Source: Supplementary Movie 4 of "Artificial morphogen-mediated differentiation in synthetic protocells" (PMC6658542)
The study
The authors make regular arrays of non-living model protocells and test how they respond to added chemicals, either mixed in evenly or supplied as gradients. The protocells are membrane-free coacervate micro-droplets, formed by liquid phase separation of the polycation PDDA with ATP. They are positioned by an acoustic standing wave and stick to a PEGylated glass base. The chemicals are a polyanionic polyoxometalate (POM, sodium phosphotungstate) and the surfactant SDS.

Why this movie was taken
It belongs to the uniform-exposure experiments, in which several POM concentrations were compared without a gradient. POM solution (500 µL, 2 mM) was added with vigorous stirring to give 1 mM final, with the acoustic field off. This is single-panel greyscale optical microscopy with no fluorescent marker, so contrast reflects optical differences only. The square array has about 110 µm centre-to-centre spacing and a mean starting droplet diameter of about 68 µm. There are 61 frames; no clock or scale bar is visible in the frames supplied, and the frame interval is not known.

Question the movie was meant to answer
Do the droplets' shape, size, internal appearance or position change after even exposure to 1 mM POM, and if so how, and is the response alike across the array?

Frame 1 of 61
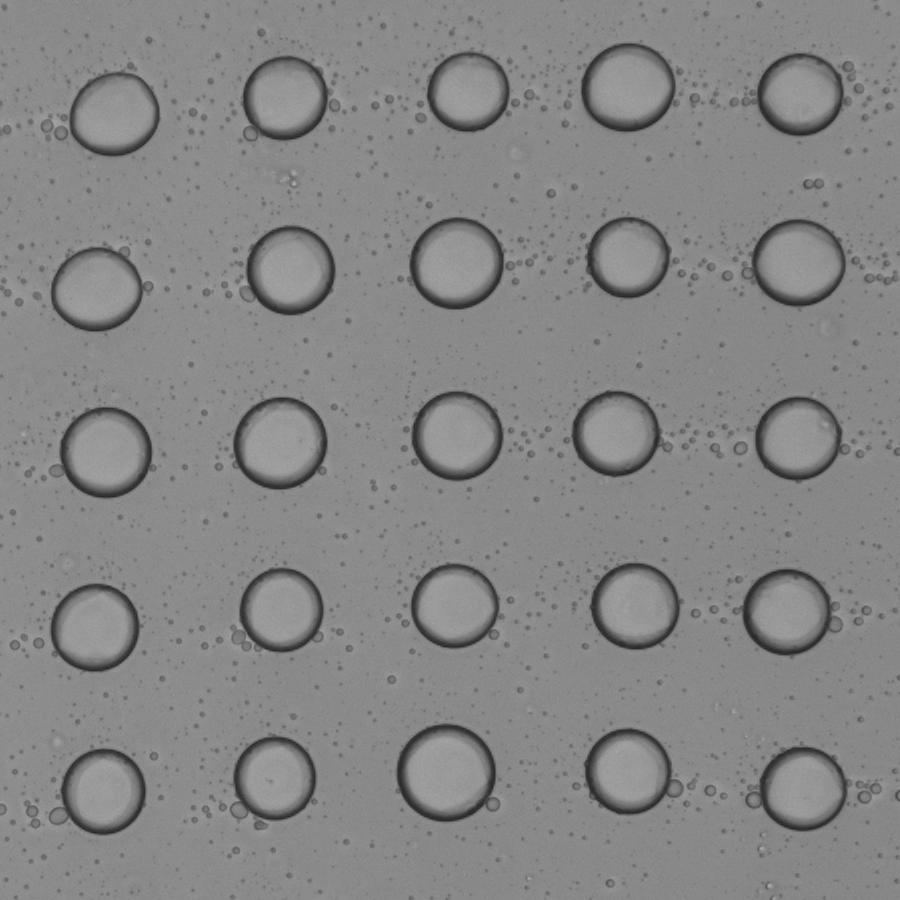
The protocells are at rest as intact liquid droplets, with no visible response to POM yet, though this frame alone cannot show whether POM has arrived. Each is a membrane-free coacervate, held together because the positively charged PDDA chains and the multivalent, negatively charged ATP attract each other and separate from water as a dense, polymer-rich liquid. All 25 droplets have smooth, even interiors and one continuous dark rim, as expected from refraction at a single curved interface, with no internal compartment or shell. Interfacial tension keeps most of them round; the slightly oval ones at one edge are probably pinned where they touch the glass.

The acoustic field gathered coacervate at the nodes of its standing wave. Small satellite droplets, strung mainly along the rows between neighbours, are probably material that never merged into the large ones. With the field off, adhesion to the PEGylated base should hold the pattern.

The experiment tests how this ion-paired liquid copes with a competitor. POM carries a high negative charge and should bind PDDA more tightly than ATP does. In earlier work on PDDA/ATP droplets, POM restructured them into membrane-bounded vesicles with a watery interior. Even mixing should expose every droplet similarly, so differences across the array would point to droplet size, adhesion or incomplete mixing.

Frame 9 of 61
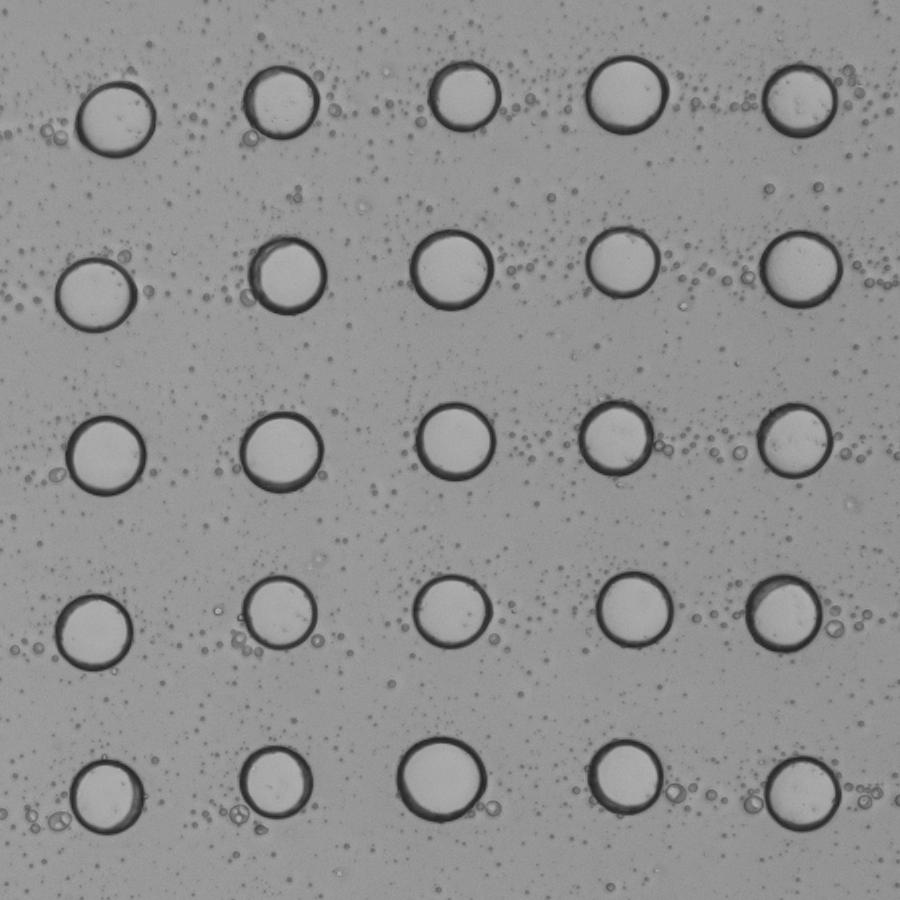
POM has now reached the protocells. After several frames without a response, all 25 contract together within a single frame step, between frames 7 and 8, losing about 11% of their diameter (roughly 30% of volume if near-spherical), then hold that size at frame 9. This synchrony fits even mixing. POM is probably displacing ATP from PDDA at the surface, and the tighter PDDA/POM complex would draw the chains together and expel water and ATP.

The rim becomes thicker, with a sharp inner edge, as expected if a POM-rich skin is forming; in related work POM assembles a semipermeable PDDA shell at the droplet surface (PMC9910039). The interior looks clearer, with only a few tiny specks in some droplets. A changed refractive index or focus could add to both effects, so neither a shell nor a watery core is proven. Rims thickened on one side suggest an uneven skin or an off-centre interior.

Several larger satellites do not shrink but already hold one or more pale vacuoles by frame 9, possibly hollowing sooner because POM has less distance to diffuse. Just before the response, droplets and satellites shift about 3 µm as one field, and the array keeps its spacing, so adhesion survives both mixing and contraction.

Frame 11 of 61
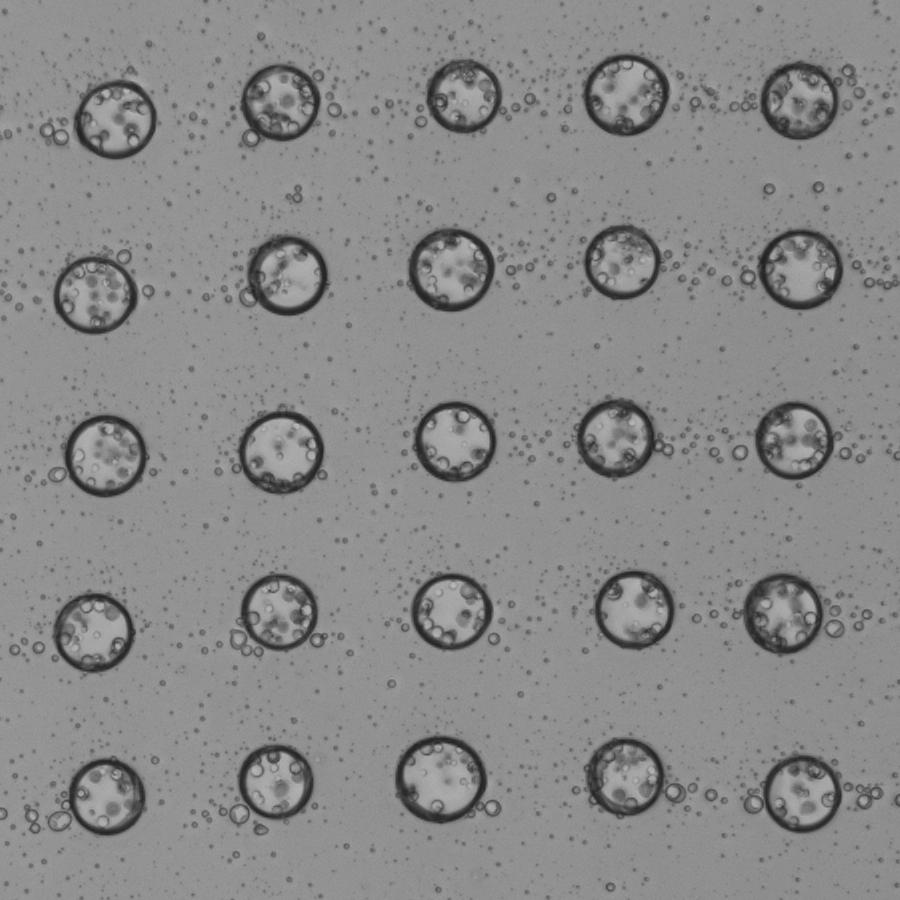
All 25 protocells now begin to vacuolate: a second, probably water-rich phase separates inside the coacervate. Small vacuoles appear everywhere in frame 10, most clearly just beneath the rim, and by frame 11 they are larger, round and bulging inward. The blurred spots nearer the centre are probably similar vacuoles above or below the focal plane, so nucleation may follow the whole inner surface.

That location fits POM entering from outside. As it takes PDDA from ATP, tighter PDDA/POM complexes probably gather in the skin, leaving PDDA-poor liquid beneath; freed ATP and counterions could then draw in water osmotically. Outer diameter rises by only about 2% over frames 9 to 11, but it does so in nearly every droplet, so net water entry has probably begun while internal demixing supplies much of the visible change.

Vacuole number and size differ between protocells, but onset is shared, again supporting even exposure. The new vacuoles also suggest that the clear interior at frame 9 was still largely coacervate, not a watery core. Positions hold.

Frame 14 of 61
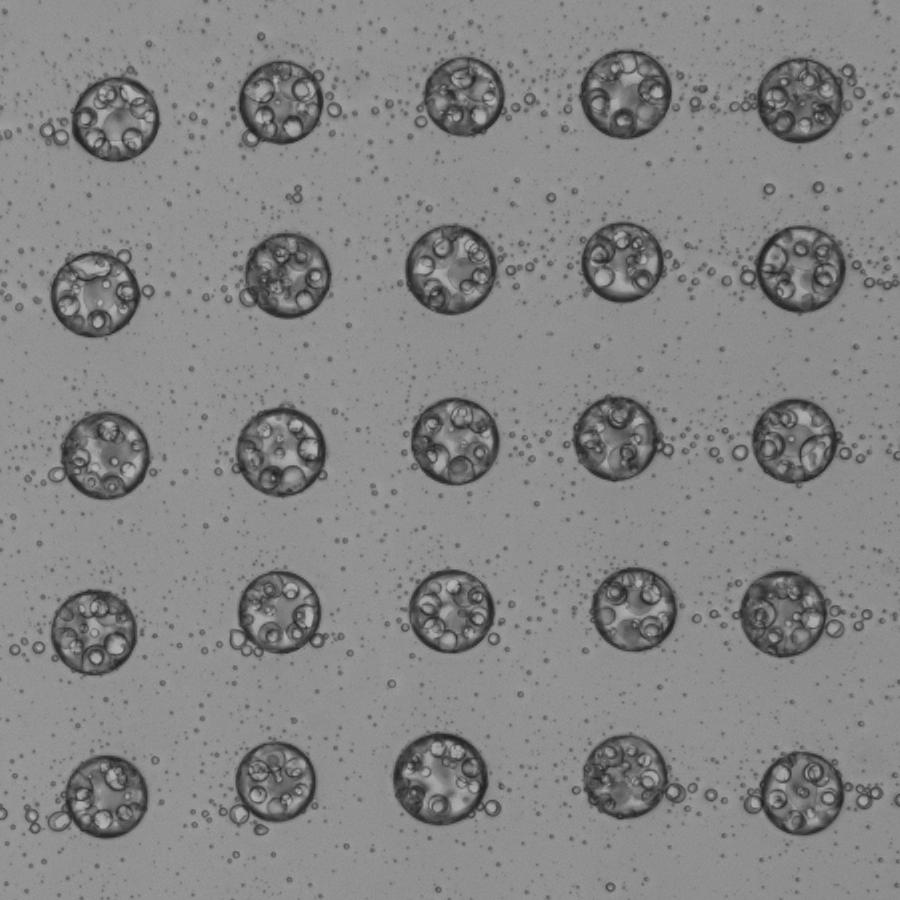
The protocells now swell faster as their vacuoles grow, so net water uptake has become the dominant process. All 25 widen steadily, by about 8% in diameter between frames 11 and 14 (roughly a quarter in volume if near-spherical), and return to within a percent or two of their starting size. Internal demixing alone would not enlarge the whole droplet. ATP and counterions released as POM takes over PDDA probably raise osmotic pressure inside, while a POM-rich skin may slow their escape; swelling of related POM vesicles has been put down to ATP-driven osmotic water entry (PMC6941959).

The vacuoles become large and rounded, still mostly around the periphery, with darker coacervate between them. In places one large vacuole replaces a cluster of small ones, so coalescence probably adds to their growth; overlapping outlines may simply lie at different depths. The dark rim thins, consistent with a stretching skin or a weaker refractive-index step as the droplet hydrates.

Vacuole patterns differ, but swelling is shared. Satellites barely change, and adhesion holds the array.

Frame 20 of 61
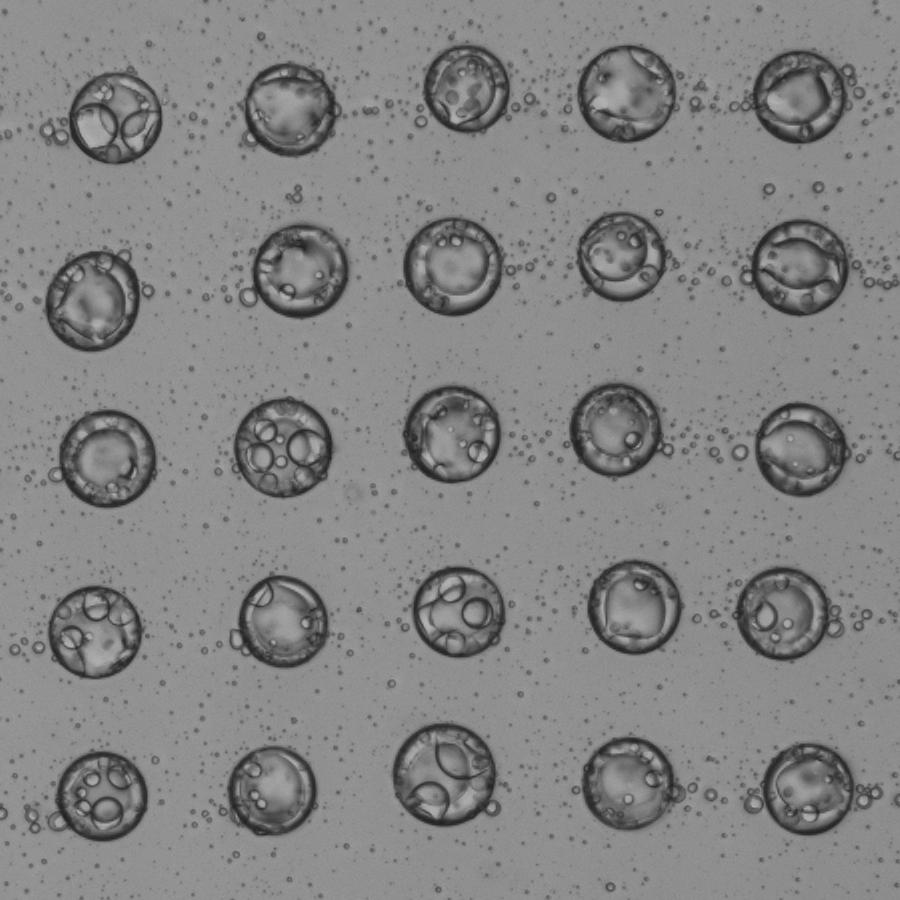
The protocells' many vacuoles now merge into a few large ones, and in most droplets into one dominant cavity, while water uptake continues. Fewer, larger vacuoles lower the internal interfacial area, so surface tension probably drives coalescence once swelling presses neighbours together and the coacervate film between them drains and breaks. Steep curved partitions and lens-shaped or pointed cavities appear just before rounder ones, as expected of recent or incomplete mergers.

Merging is less synchronous than the earlier steps. One cavity dominates in a droplet by frame 17, and most follow by frames 19 to 20, but several still hold separate vacuoles. Exposure looks even, so chance vacuole arrangement and film rupture probably set the timing.

Diameter rises about another 9%, taking the droplets 7–9% beyond their starting size, or roughly a quarter more volume if near-spherical. Remaining coacervate is displaced into a ring beneath the rim, suggesting a vesicle-like layout, though its composition is unproven. Some droplets shift several micrometres or turn oval while satellites stay put, so swelling is probably uneven against their adhesion to the glass; the array survives.

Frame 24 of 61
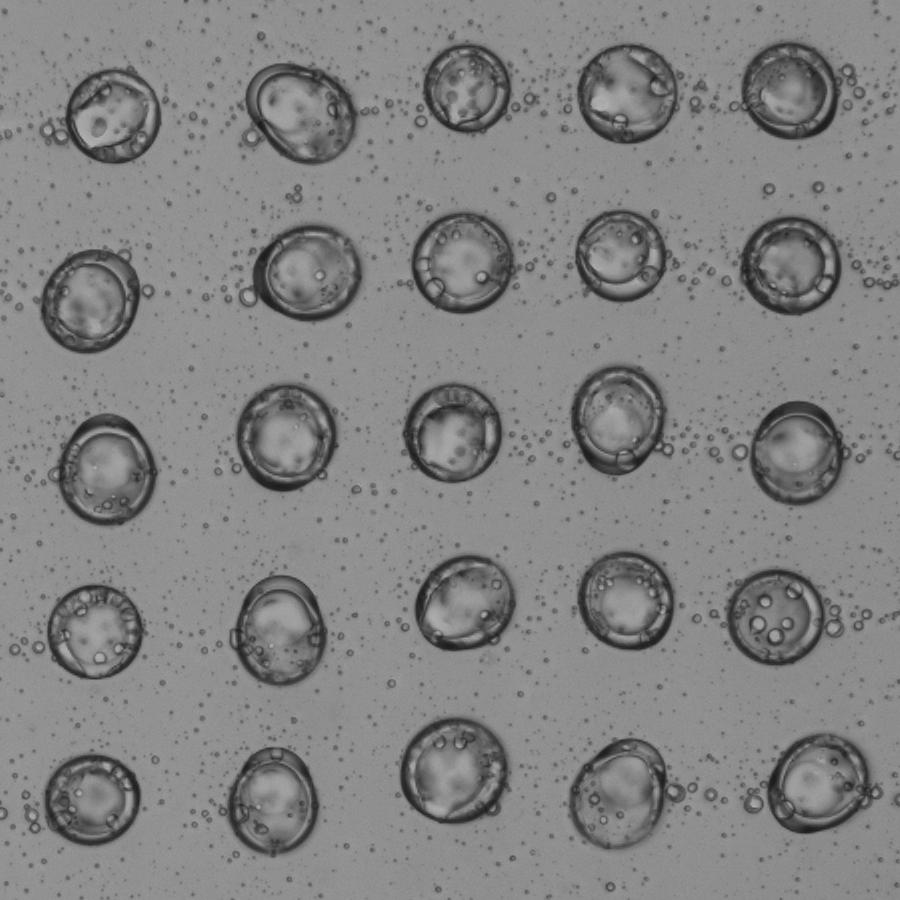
The protocells finish consolidating into one dominant cavity, and many now swell from one side only. The last large vacuoles merge quickly: a pair of lens-shaped cavities in one droplet survives to frame 21 and is a single cavity a frame later, consistent with sudden film rupture. By frame 24 only small vacuoles remain alongside the main cavities.

In the most distorted droplets, coacervate gathers in a thick dark crescent whose outer edge hardly moves while the opposite end advances, lengthening the droplet by roughly 10–20% with little widening. The crescent stands out from the round body with a shoulder on either side and can hold its own small vacuoles, so it is probably fluid coacervate pushing through a weak or open place in the skin. Blurred marks inside the clearest droplets travel in the same direction as the far end, suggesting that the older body is carried away from the crescent rather than stretched at its tip. Local adhesion or tilt could contribute.

Bulges point in different directions, even among neighbours, while satellites stay put, which argues against flow or a shared gradient. A few droplets remain nearly round, so this step is less uniform than the initial contraction.

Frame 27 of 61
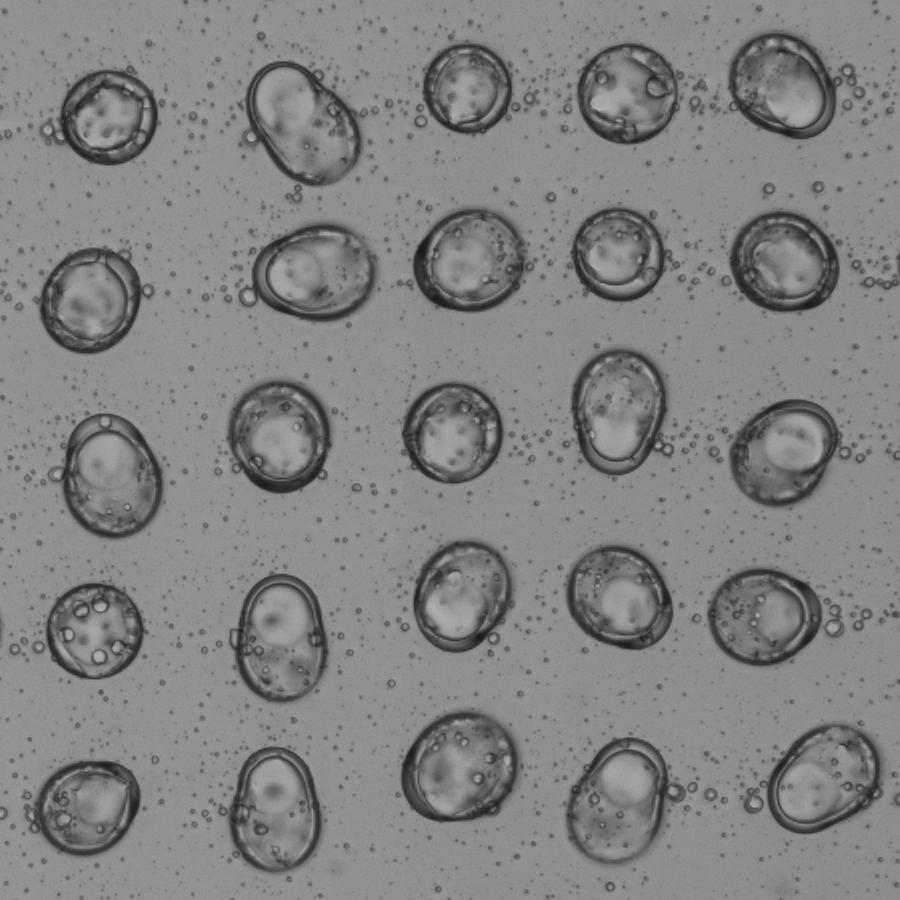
The protocells keep taking up water, and one-sided growth now spreads through the array while the earliest bulges stretch into egg-shaped vesicles. The longest gain roughly another 15% in length with almost no widening, so volume is probably still rising.

In these droplets the dark crescent at the trailing end thins and lightens as the pale cavity pushes into it, suggesting that its coacervate is being spread into new wall or is hydrating. Blurred marks inside the clearest vesicles shift along with the advancing end, so the older body seems to be displaced from the crescent side, with extension mainly near the crescent. A clear zone lies beside the crescent, within the droplet's original footprint. The advancing half looks speckled partly because it now overhangs satellites that were already on the glass and do not move; small vacuoles and wall texture add to it.

Other droplets that were nearly round develop a crescent and begin extending away from it by frames 26 to 27. In one droplet the crescent shifts around the rim, so it is not always a fixed anchor. Several droplets still barely change. Varied directions and stationary satellites again favour local differences in wall strength or adhesion over flow.

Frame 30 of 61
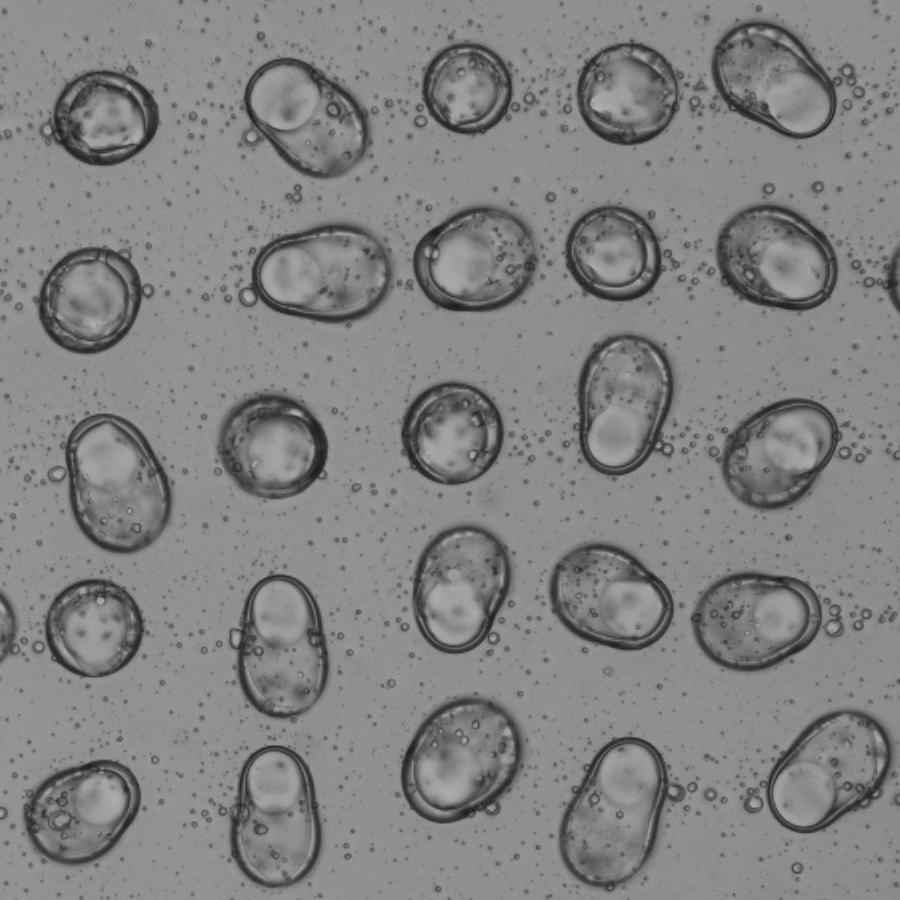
The protocells keep elongating as water enters, and many become pear-shaped or slightly waisted, with a narrow clear end and a broader speckled end. The longest gain about another 10–15% in length over three frames with little widening, while the clear end stays put; the first droplet to bulge has already almost stopped. In one vesicle the broad end swings sideways around the clear end, and the clear zone lies within the original footprint, so it probably marks the adhesion site.

The dark crescent has largely dwindled to a thin, even rim in these vesicles, strengthening the idea that its coacervate feeds wall growth. The smooth clear wall is probably newly made, pushing the older body out over the satellites on the glass, which stay in place and show through it.

Slower protocells still consolidate: one clears nearly all its remaining vacuoles by frame 30, probably by fusion with the main cavity. In a droplet that stays round, a large rim vacuole that had grown since about frame 23 vanishes in a single frame, at 29, as expected of sudden film rupture. Another's crescent moves around the rim and its bulge changes direction. The response remains asynchronous.

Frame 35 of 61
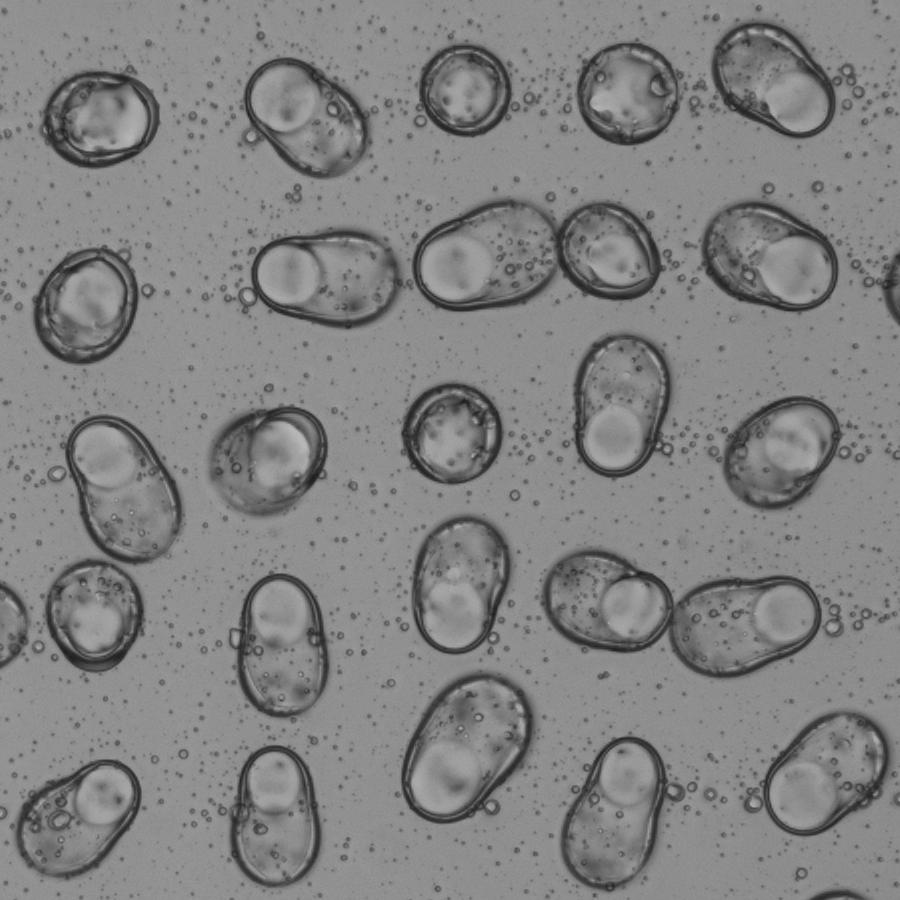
Growth is now running down in the earliest vesicles while latecomers pass through the same elongation. Many pear-shaped vesicles with little or no crescent left keep almost constant length, whereas several that were still egg-shaped at frame 30 gain roughly 15–20%, mostly by frame 33, then slow. Water entry has probably balanced wall tension in the stalled ones, because the osmotic drive has fallen, the coacervate reserve is spent or the POM-rich wall has stiffened.

In one latecomer, the thick crescent gives way to a clear lobe as the rest of the body moves off over nearby satellites and blurs, probably rising out of focus. This strengthens the idea that the crescent supplies smooth new wall. The pale discs gain sharp circular edges inside the original footprints, which favours the adhesion patch, though an opening in older skin is also possible.

Elongation brings two pairs of neighbours into contact, but their rims stay distinct with no visible fusion, consistent with a solid-like skin. Three protocells remain nearly round. In one of them two new vacuoles grow where the rim vacuole vanished at frame 29 and fuse by frame 35, so its outer form is arrested but its interior is not.

